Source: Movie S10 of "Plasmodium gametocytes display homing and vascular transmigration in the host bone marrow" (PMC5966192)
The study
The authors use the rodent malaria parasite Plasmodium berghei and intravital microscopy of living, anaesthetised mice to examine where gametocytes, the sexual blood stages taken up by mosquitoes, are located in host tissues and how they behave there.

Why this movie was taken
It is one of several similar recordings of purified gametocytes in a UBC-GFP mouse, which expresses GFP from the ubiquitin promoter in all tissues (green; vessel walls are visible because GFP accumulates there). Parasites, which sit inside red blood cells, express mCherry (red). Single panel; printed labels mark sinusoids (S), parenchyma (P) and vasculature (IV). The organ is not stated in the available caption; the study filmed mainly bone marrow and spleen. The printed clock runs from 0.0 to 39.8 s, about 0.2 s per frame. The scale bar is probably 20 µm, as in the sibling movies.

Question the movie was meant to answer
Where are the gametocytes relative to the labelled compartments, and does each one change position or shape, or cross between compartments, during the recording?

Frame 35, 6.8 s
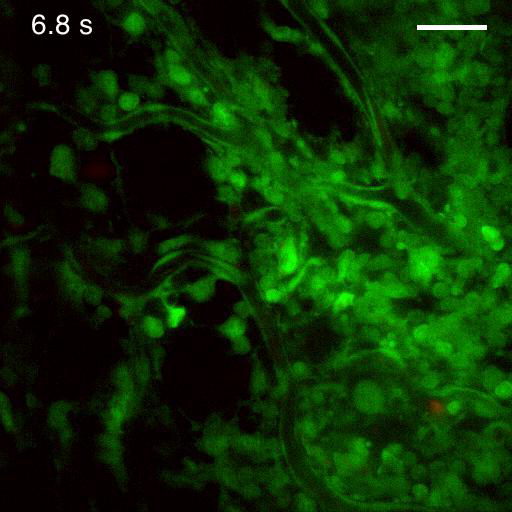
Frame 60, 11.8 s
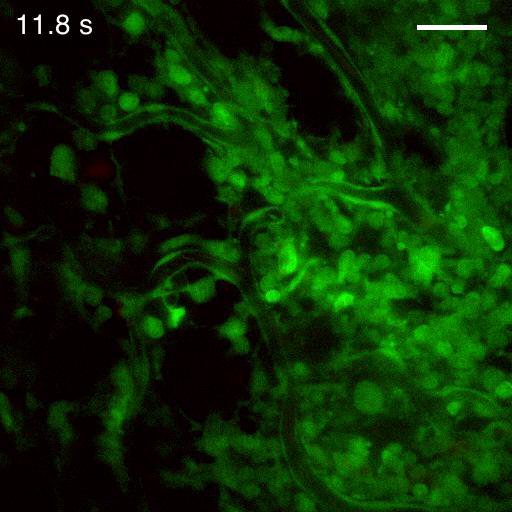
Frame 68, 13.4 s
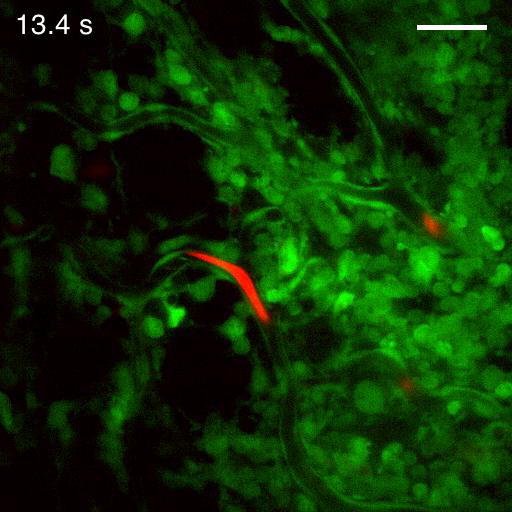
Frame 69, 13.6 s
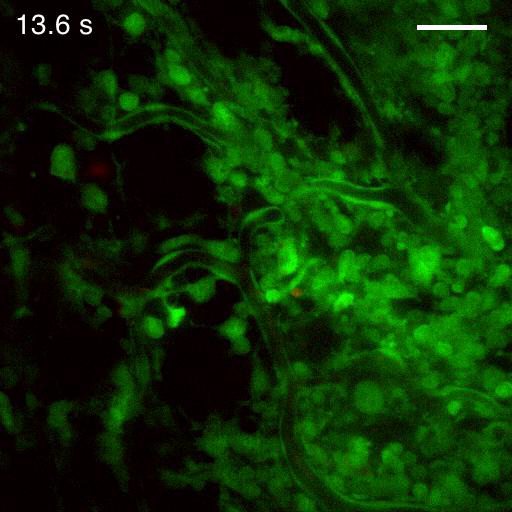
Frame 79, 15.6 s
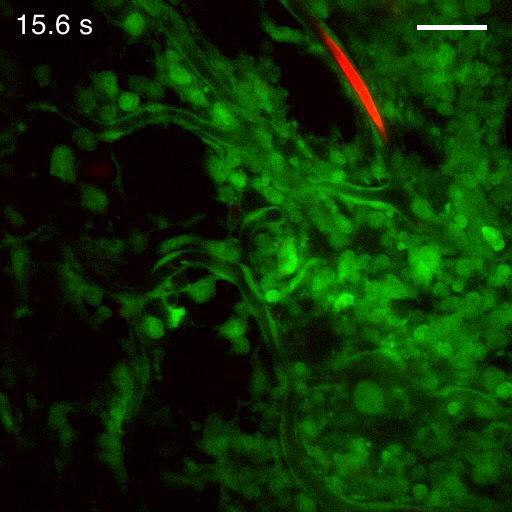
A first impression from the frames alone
The 'pairs' and 'trains' of gametocytes may be one fast cell imaged two or three times in a single scan. In frames 29, 40, 126, 143, 160 and 178, two mCherry bodies sit at nearly the same two places: one on the outer arm of a dipping channel, one on the arm rising to the arch, roughly 15-25 µm apart if the bar is 20 µm. Independent cells should not keep repeating one spacing. If the scan runs top to bottom, a fast cell could be caught going down the outer arm, outrun the scan through the dip, and meet it again on the rising arm. It could then go over the arch and catch the scan a third time in the descending vessel. Frame 126 shows this layout, with bodies on both arms and a third near the fork. Assuming the scan fills the 0.2 s frame, both gaps in frame 126 imply roughly 1-2 mm/s (my rough estimate). This would revise the notes' small-group reading, lower the cell count, fix flow as left arm to arch to central vessel, and suggest arteriole-like speed.

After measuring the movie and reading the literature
Paired parasites are often one cell scanned twice
In one U-shaped vessel, nearly all parasite "pairs" in this movie fit one blood-borne cell, moving at about 2 mm per second, that the slower line-by-line scan recorded twice as the cell dipped and rose.

Gametocytes in this movie flash through small vessels and are usually gone by the next 0.2 s frame. In a U-shaped channel they often appear as two bodies at once. I tested whether each pair is one cell recorded twice.

What could not be tested comes first: no metadata or rotated scan is available, so the scan mechanism is inferred. One prediction failed: a third image in the central vessel, expected for all 21 pairs, appears in place once. Cells may slow or branch off beyond the arch; this is untested.

The pairs are real, in 21 frames. The first reader's reason, a repeated spacing, is wrong: gaps span 16 to 46 µm. The better evidence is how they vary. The lower the outer body sits, the nearer its partner lies to the dip (Spearman -0.84; -0.91 after dropping four ambiguous frames), until they fuse into one streak. That is expected if a cell overtakes a downward scan and meets it again while climbing. Each pair yields a speed, together 2.0±0.26 mm/s, with four times more relative spread when partners are shuffled (p=5e-5). A simulation on the measured path reproduces the pattern at 2 mm/s, with no pairs for slower cells.

The strongest test came last. Fourteen frames had a rising-arm body with no visible partner, which counted against the idea. The model says where each hidden, out-of-focus partner should lie; signal was found there in 9 of 13 testable frames, about 0.7 expected by chance. The four misses are the four dimmest bodies. In all, 30 of 35 frames with a rising-arm body have a partner.

Other evidence is weaker: streak angles suggest somewhat faster flow, mostly 2.5-3.2 mm/s, and predicting the outer body from the inner barely beats a fixed position. Flow direction cannot be read, since reversing scan and flow together gives the same pictures. Arteriole identity is untested.

No opened movie clearly repeats the double images: S7 is too crowded, S9 ambiguous, S11 and S12 lack a dip. Stretching or flattening appears in three of four.

I found no mention of this in the paper. Its plotted intravascular speeds stay below about 20 µm/s, tracked at 500 ms. The physics of apparent cell size is known; double images at a vessel dip are a new case. In this vessel, counts and shapes of fast cells are not literal. Any bearing on the deformability index is conjecture.

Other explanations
1. Two separate cells arriving together: predicts spacing independent of scan phase, or one fixed gap. Fixed gap misses by 9.4 µm; shuffled pairs spread four times more; and it does not predict hidden partners. About 0.03 for the set; single pairs may still be chance.
2. Cells pausing at two preferred sites: predicts fixed positions and persistence. A fixed B position does fairly well (2.8 µm against 1.6), because B is squeezed into a short stretch, but positions slide together and do not persist. About 0.01.
3. Frame averaging or blending ghosts: frame averaging is described for another setting; no near-duplicate frames found; ghosts would not follow the dip geometry. About 0.01.
4. Real stretching in place of scan stretching (affects lengths, not pairs): would not make long images rarer. S7 left limb 43 images of median 44 rows, right limb 194 of 12 rows; products 1892 and 2328. Some real deformation remains possible.

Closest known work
PMC6610068 (opened in passages), the nearest: apparent cell size = real size x Vscan/(Vscan - Vcell), larger when scanning with flow, smaller against it. Same: the physics of stretching and flattening. Differs: line scans along brain vessels; passages read do not describe one cell imaged twice in a frame. Left as new: the double image at a vessel dip, its use as a speed estimate, and its presence in this gametocyte movie.
PMC13289718 and PMC12671177 (search listing only): rolling-shutter distortion in scanning instruments, general.
PMC9022085 (search listing only): RBC velocity from line scans.
PMC5966192 (source, opened in passages): circulating gametocytes, without this effect.
Searches 20-22, 27-29, 37, 38 returned no paper on double images of a blood cell at a bend; a title and abstract search could miss one.

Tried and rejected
Fixed spacing as the diagnostic: rejected, 16-46 µm. The refuter 'spacings scatter widely': invalid, since one-cell imaging predicts a wide, lawful spread. The refuter 'bottom-to-top scan': invalid, it would reverse the inferred flow. Unequal brightness as refuter: A dims to the left, apparently out of focus. General triplets: rejected, 1 of 21. S7 pair test: uninformative. S9 pair test: ambiguous, no excess but negative position link; my earlier by-inspection statement that S9 shows none was too strong. Flow direction from side-branch moves: too few events.

